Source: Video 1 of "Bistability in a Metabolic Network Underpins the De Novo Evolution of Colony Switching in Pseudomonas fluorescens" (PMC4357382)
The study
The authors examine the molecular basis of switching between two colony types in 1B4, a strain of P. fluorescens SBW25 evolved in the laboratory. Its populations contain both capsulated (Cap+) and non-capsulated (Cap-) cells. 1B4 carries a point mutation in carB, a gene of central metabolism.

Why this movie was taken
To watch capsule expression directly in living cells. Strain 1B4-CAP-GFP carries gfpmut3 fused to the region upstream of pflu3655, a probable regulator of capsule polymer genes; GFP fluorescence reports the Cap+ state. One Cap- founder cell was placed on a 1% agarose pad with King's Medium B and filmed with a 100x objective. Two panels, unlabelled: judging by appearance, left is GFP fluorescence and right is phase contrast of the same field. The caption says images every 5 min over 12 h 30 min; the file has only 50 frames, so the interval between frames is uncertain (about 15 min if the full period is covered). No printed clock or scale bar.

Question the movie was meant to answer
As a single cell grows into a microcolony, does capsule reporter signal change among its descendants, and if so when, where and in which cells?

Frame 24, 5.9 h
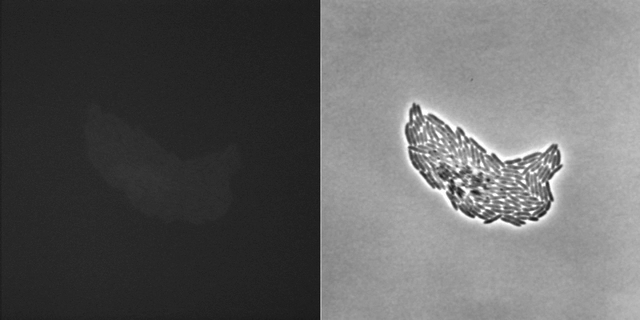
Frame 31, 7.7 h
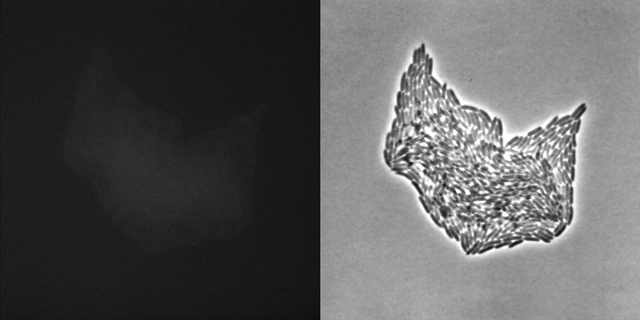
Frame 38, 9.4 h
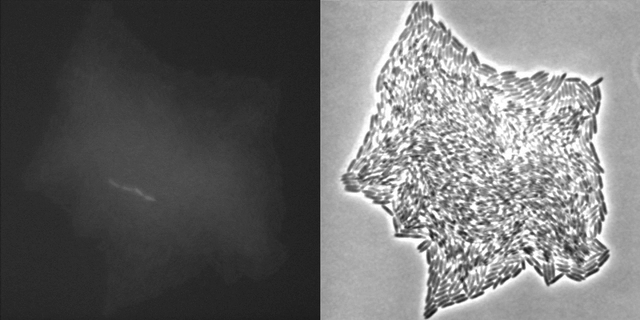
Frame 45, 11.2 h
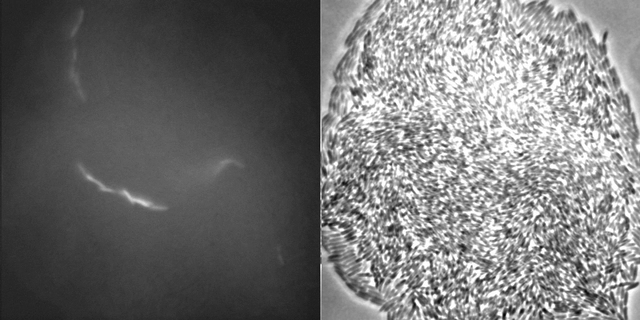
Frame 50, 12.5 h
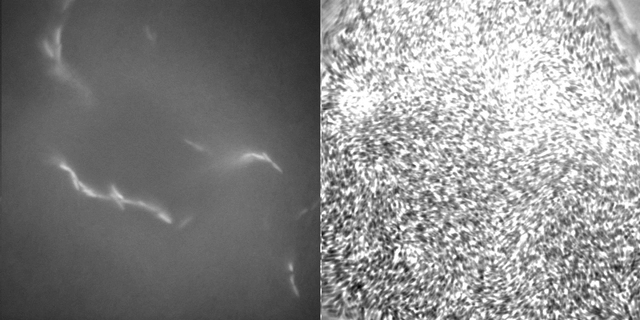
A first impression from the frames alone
Cap+ lineages become visible at different sizes, suggesting silent inherited commitment before reporter onset. The first group is about two rods long when it rises above the glow. The arm group is already several rods long while still faint, and brightens along its length over the next frames. The marginal group starts short. If every lineage lit up a fixed lag after one cell switched, the groups should be similar in length at first detection. The mismatch fits an ancestor passing on an unseen committed state, with relatives crossing the GFP threshold together hours later. It could separate a commitment step from an expression step, perhaps triggered by colony conditions. Alternatives are local recruitment of neighbours, different depths, or glow hiding the start.

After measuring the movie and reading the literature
One glowing bacterial chain appears already long
In one growing colony, six of seven measured groups of capsule-reporter cells begin glowing at about one or two cells long, while one chain is about two to three cells long when its glow begins and five long while still dim; whether an ancestor had silently decided earlier was not testable.

What cannot be tested comes first: this movie cannot show that the arm cells share one ancestor, because the colony is multilayered and tracking fails, and it has no marker of commitment before GFP. Silent inheritance therefore stays an inference.

A Cap- founder grows into a colony, and bright capsule-reporter chains then appear. The first chain goes from a speck at frame 34 to about two rods at frame 35. The arm chain is first detectable at frames 39-40, also as about two rods, but its visible length then jumps to about 70 px by frame 43, faster than growth allows. Cells already present brightened into view, and the top third lagged the middle by one to two frames. Injected lines of known length are recovered well, so this is not a detection failure for chains of that brightness. At matched peak contrast the arm is 38-71 px and five other groups 10-29 px. At matched total light the gap to the first chain shrinks, 53 against about 70 px, which weakens the original comparison.

How much hidden ancestry does this need? Fitting onset with synthesis plus dilution, over doublings of 50-120 min, several thresholds and two rod lengths, 6 of 7 groups start at about one cell or at most two; the arm alone needs about one generation, 1.04 (0.64-1.45) at 61 min. This lowers my earlier 1.4. Several groups give impossible negative values and some fits are poor, so these numbers rank groups better than they date events.

So the general claim, that lineages light up after silent commitment, is contradicted in most groups. For the arm, silent predisposition, separate switching of neighbours, and slower brightening all remain. Its staggered onset argues against relatives crossing threshold together. Equal ridge widths argue against defocus, while a faint start at frame 38 would shorten any silent period.

S2 Video starts Cap+ and dims, so it is no test. S2 Fig shows another colony with mixed groups, as snapshots only. The paper reports a colony-size threshold, random switching and heritability; Fig 6 and S6 Fig simulate single cells, not lineages. It reports no onset size or lag.

The nearest known case is Candida white-opaque switching, where full pedigrees demonstrate predisposition followed by activation in relatives. E. coli mar sub-lineages share activity. A ribosome/RsmAE model offers a possible heritable pre-state, but its primary paper was not found.

This is one suggestive chain in one colony. Monolayer lineage tracking over many onset events would settle it.

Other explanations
(1) Silent inherited commitment, then joint GFP rise, ~20%. For: about one generation (roughly 0.6-1.9 over all settings) unexplained in the arm. Against: 1 of 7 groups, top third staggered, clonality untested.
(2) Slower reporter rise in the arm (within the 60%). For: fitted rise 6.1 against 9.2 per frame in the first group; median cross-section 55, 64, 78, 95 against 49, 65, 68, 94, 128, 172. Against: the right group has a similar fitted 5.8, though that fit is poor, yet starts near one rod, so slowness alone is not enough.
(3) Adjacent cells switching separately, by local conditions or recruitment (within the 60%). For: staggered thirds. Against: no lateral spread seen in the arm at onset; chance adjacency should be rare with so few groups among thousands of cells (inference).
(4) Depth or defocus, ~5%. For: the colony is multilayered late and the right group is blurred. Against: arm and first-chain ridge widths are equal at onset (FWHM 5 px).
(5) Glow or threshold hiding an earlier start, ~15%. For: below about 4-5 grey levels nothing is detectable, and the arm's middle third already read 4.8 at frame 38 against a neighbour 1.4, although the wider null maximum was not exceeded (3.3 against 3.4). An earlier onset would shorten the silent period. Against: injected lines are recovered.

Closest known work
PMC9162332 (opened by passages), nearest: Candida white-opaque switching, where tracked pedigrees show an event predisposing a lineage, then several related cells activating Wor1, up to four simultaneously, and mixed-fate pedigrees. Same logic; there it is proven by tracking. Left as new here: at most one untracked chain in a bacterial capsule switch.
PMC10359894 (opened): E. coli mar; contiguous sub-lineages share promoter activity. Differs: inducible, not a silent step.
PMC6519391 (opened): related switcher 6B4; describes the ribosome/RsmAE model, citing Remigi et al. 2019, which could supply a heritable pre-state. No onset size or lag in the passages read. Remigi 2019 was not found by search and is unchecked; it may contain lineage data.
PMC4357382 (source, opened).

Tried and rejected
Backtracking by phase matching: failed, correlation about 0.4. Sub-threshold arm signal at frames 34-38: ridge scores 3.0-3.5 against null maxima 3.2-3.9; at frame 37 and earlier or 38 not above null, though thirds at frame 38 exceed one neighbouring strip. Length-only extrapolation to one ancestor: arm frame 33, first frame 30, each +/-1.5 frames for a 10-17 px rod. Defocus alone: widths equal. Display gain: steady noise. Slow rise alone: right group counter-example, weak because its fit is poor. First robustness and injection script returned nothing and was rerun in smaller form; a check failed on an import.

